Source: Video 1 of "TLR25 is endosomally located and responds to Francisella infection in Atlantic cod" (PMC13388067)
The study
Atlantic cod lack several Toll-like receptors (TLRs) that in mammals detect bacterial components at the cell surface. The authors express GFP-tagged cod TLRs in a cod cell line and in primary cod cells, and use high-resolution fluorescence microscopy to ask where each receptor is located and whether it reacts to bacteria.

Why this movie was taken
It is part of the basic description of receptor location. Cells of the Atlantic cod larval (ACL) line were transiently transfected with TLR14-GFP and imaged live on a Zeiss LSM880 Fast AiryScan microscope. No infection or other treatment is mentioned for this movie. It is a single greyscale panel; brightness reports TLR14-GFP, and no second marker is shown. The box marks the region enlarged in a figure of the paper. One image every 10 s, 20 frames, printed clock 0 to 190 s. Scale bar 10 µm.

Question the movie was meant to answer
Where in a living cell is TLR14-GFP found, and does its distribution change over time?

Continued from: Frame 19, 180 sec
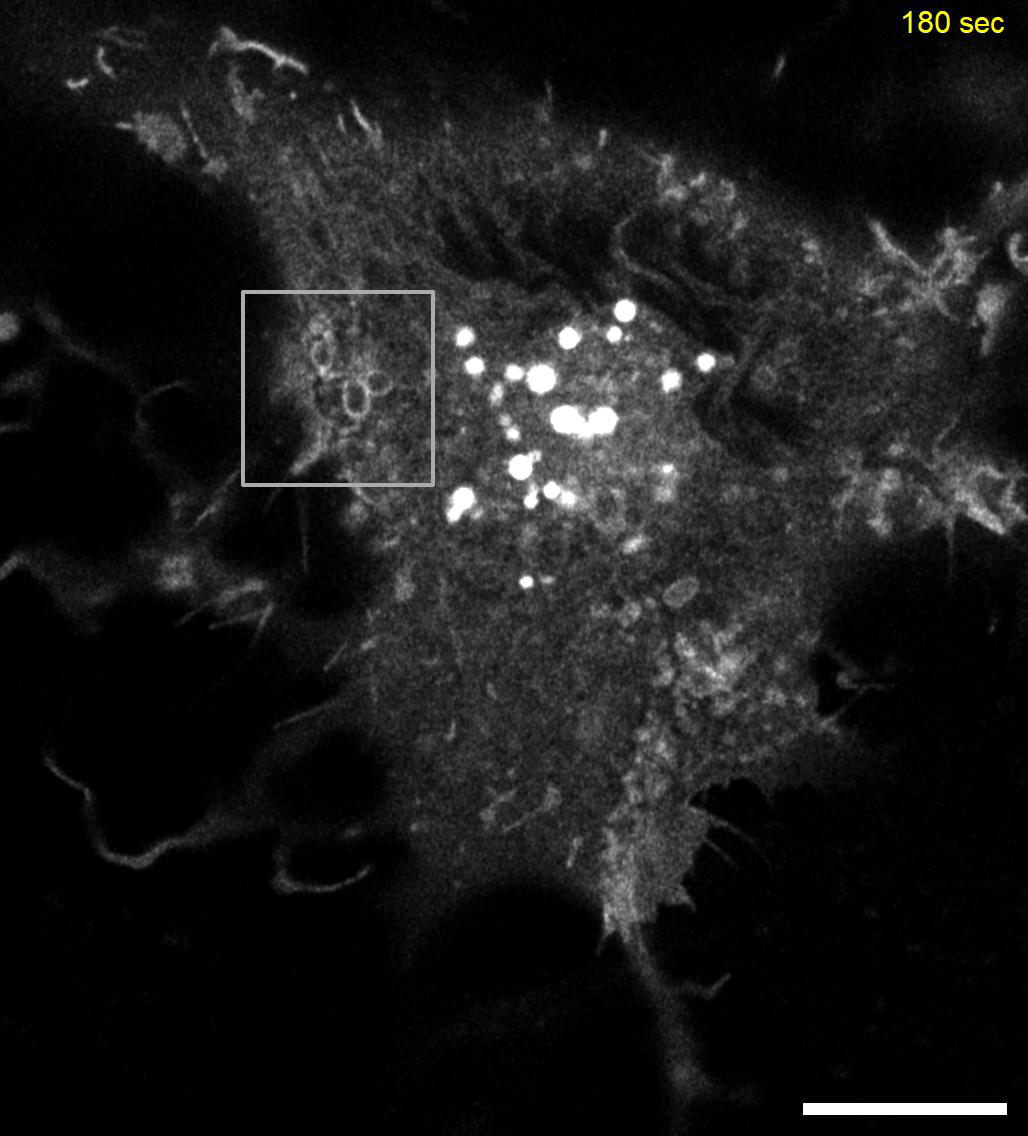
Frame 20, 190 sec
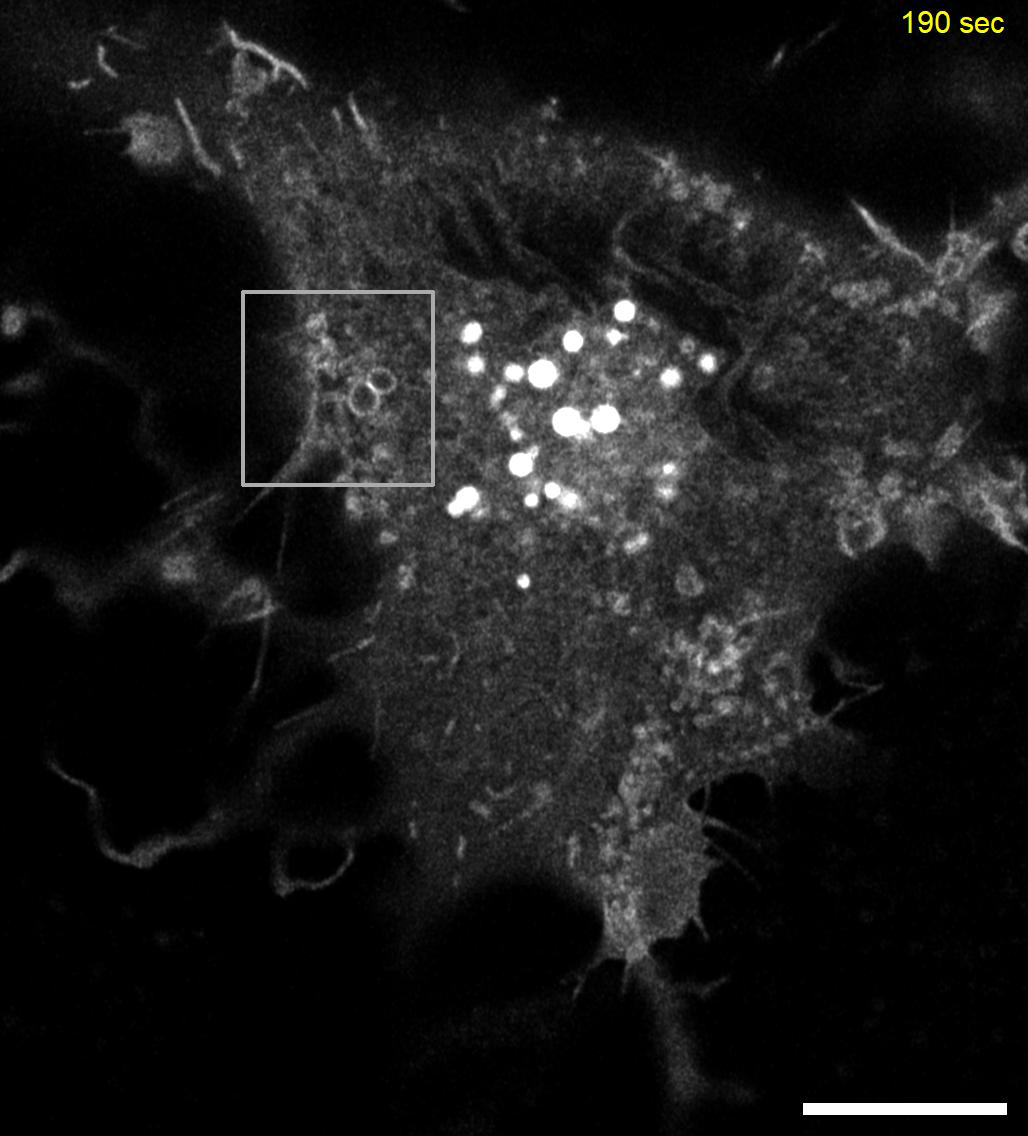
The cell ends the movie in a burst of folding, while its internal compartments touch without visibly merging. The toothed sheet beside the lower process keeps advancing and sprouts spikes. On the opposite flank, folded membrane gives way to a ring 2–3 µm across right at the edge, next to a short, pointed sheet. This looks like a ruffle curling into a macropinocytic cup, but the ring could still be open to the outside.

In the box, the elongated compartment becomes nearly round, so its stretching was reversible, and a receptor-bearing wall still separates it from its long-lived neighbour. That neighbour has kept a rim of about 1.2 µm for 190 s while drifting about 1.5 µm inward, so it neither shrank measurably nor fused. The vesicle inward of the lower flank shortens again; it has shifted almost 2 µm since 130 s, but not toward the filled bodies. Between the two brightest bodies a narrow gap reopens, still partly bridged by a smaller body.

Across 190 s, TLR14 remains at the plasma membrane, in rimmed vesicles and in filled bodies. The membranes move constantly, without obvious net redistribution; without organelle markers, endosomal or lysosomal identity stays provisional.

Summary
The cell holds TLR14-GFP in a fast-moving surface pool and a slower internal pool. From 0 s the receptor marks the cell margin, spikes and ruffles. Probably driven by actin, these reshape within tens of seconds: membrane steadily fills a notch from 0 to 60 s, and a toothed sheet spreads beside the lower process from 160 s. Ruffling is uneven in time: bright folds on the opposite flank fall from about 25 µm² to 10 µm² at 130 s, then rise to 32 µm² at 190 s. On the lower flank, folded membrane organises into rings and a large oval by 120 s; a smaller ring lies there at 150 s, and a dense ring cluster remains at 190 s. This fits macropinocytosis, although no sealing or pinching off is resolved.

In the box, one rimmed vesicle about 1.2 µm wide can be followed for the whole movie, drifting about 1.5 µm inward without shrinking or fusing. A larger one holds its 1.4 µm diameter until 130 s, with a bright lobe against its rim from 80 to 120 s, then leaves view. Three vesicles crowd together at 90 s, and two touch at 190 s with a wall still between them. The filled bodies in the central cell mostly hold position; one outlier moves 1.1 µm inward in a single step between 20 and 30 s. The brightest pair repeatedly meets and parts.

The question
The movie answers this partly. TLR14-GFP occurs on surface protrusions and folds, on the rims of hollow vesicles, and in bright filled bodies; all three are visible at 0 s and still present at 190 s. Locally the distribution changes constantly. There is no clear net shift between surface and interior: signal around the filled bodies falls about 4%, and signal elsewhere falls about 10% by 150 s and recovers to about 5% below its start as ruffles return. Saturation of the filled bodies and a single optical plane limit that comparison. Organelle identity, ruffle-to-endosome transport and delivery to the filled bodies remain unproven without second markers, and one overexpressing cell cannot establish the native receptor's behaviour.

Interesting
The lower flank gathers rings without any reported stimulus while other ruffles recede (90–130 s). This could be constitutive macropinocytosis sampling surrounding fluid and carrying TLR14 inward. In macrophages, PI3K activity is needed for ruffles to seal rather than to form [PMC8355319]. Confidence is moderate; 70-kDa dextran uptake, a membrane-only marker and EIPA or PI3K inhibition, with volumetric imaging, would test uptake and whether TLR14 is merely passive cargo.

Contacts differ in lifetime. The brightest pair meets and parts, but a small rimmed vesicle stays beside one filled body almost throughout, and two boxed neighbours remain close from 80 to 190 s with walls persisting. They may tether without fusing, or exchange material briefly. Confidence is high for proximity in this plane, low for mechanism; faster 3D imaging with Rab5/Rab7 and a photoactivatable cargo would distinguish these.

Filled bodies stay bright for 190 s. In an acidic lumen, exposed GFP usually dims, so these may be mildly acidic endosomes, compartments with GFP shielded from the lumen, or protein clusters. Lamprey TLR14d forms clusters around the nucleus that depend on its TIR domain, and its authors report similar clustering for fish TLR14/18 [PMC10151648]. Confidence is low, partly because the tag's orientation is not stated; LAMP1, LysoTracker, bafilomycin, a TIR deletion and lower expression would help.

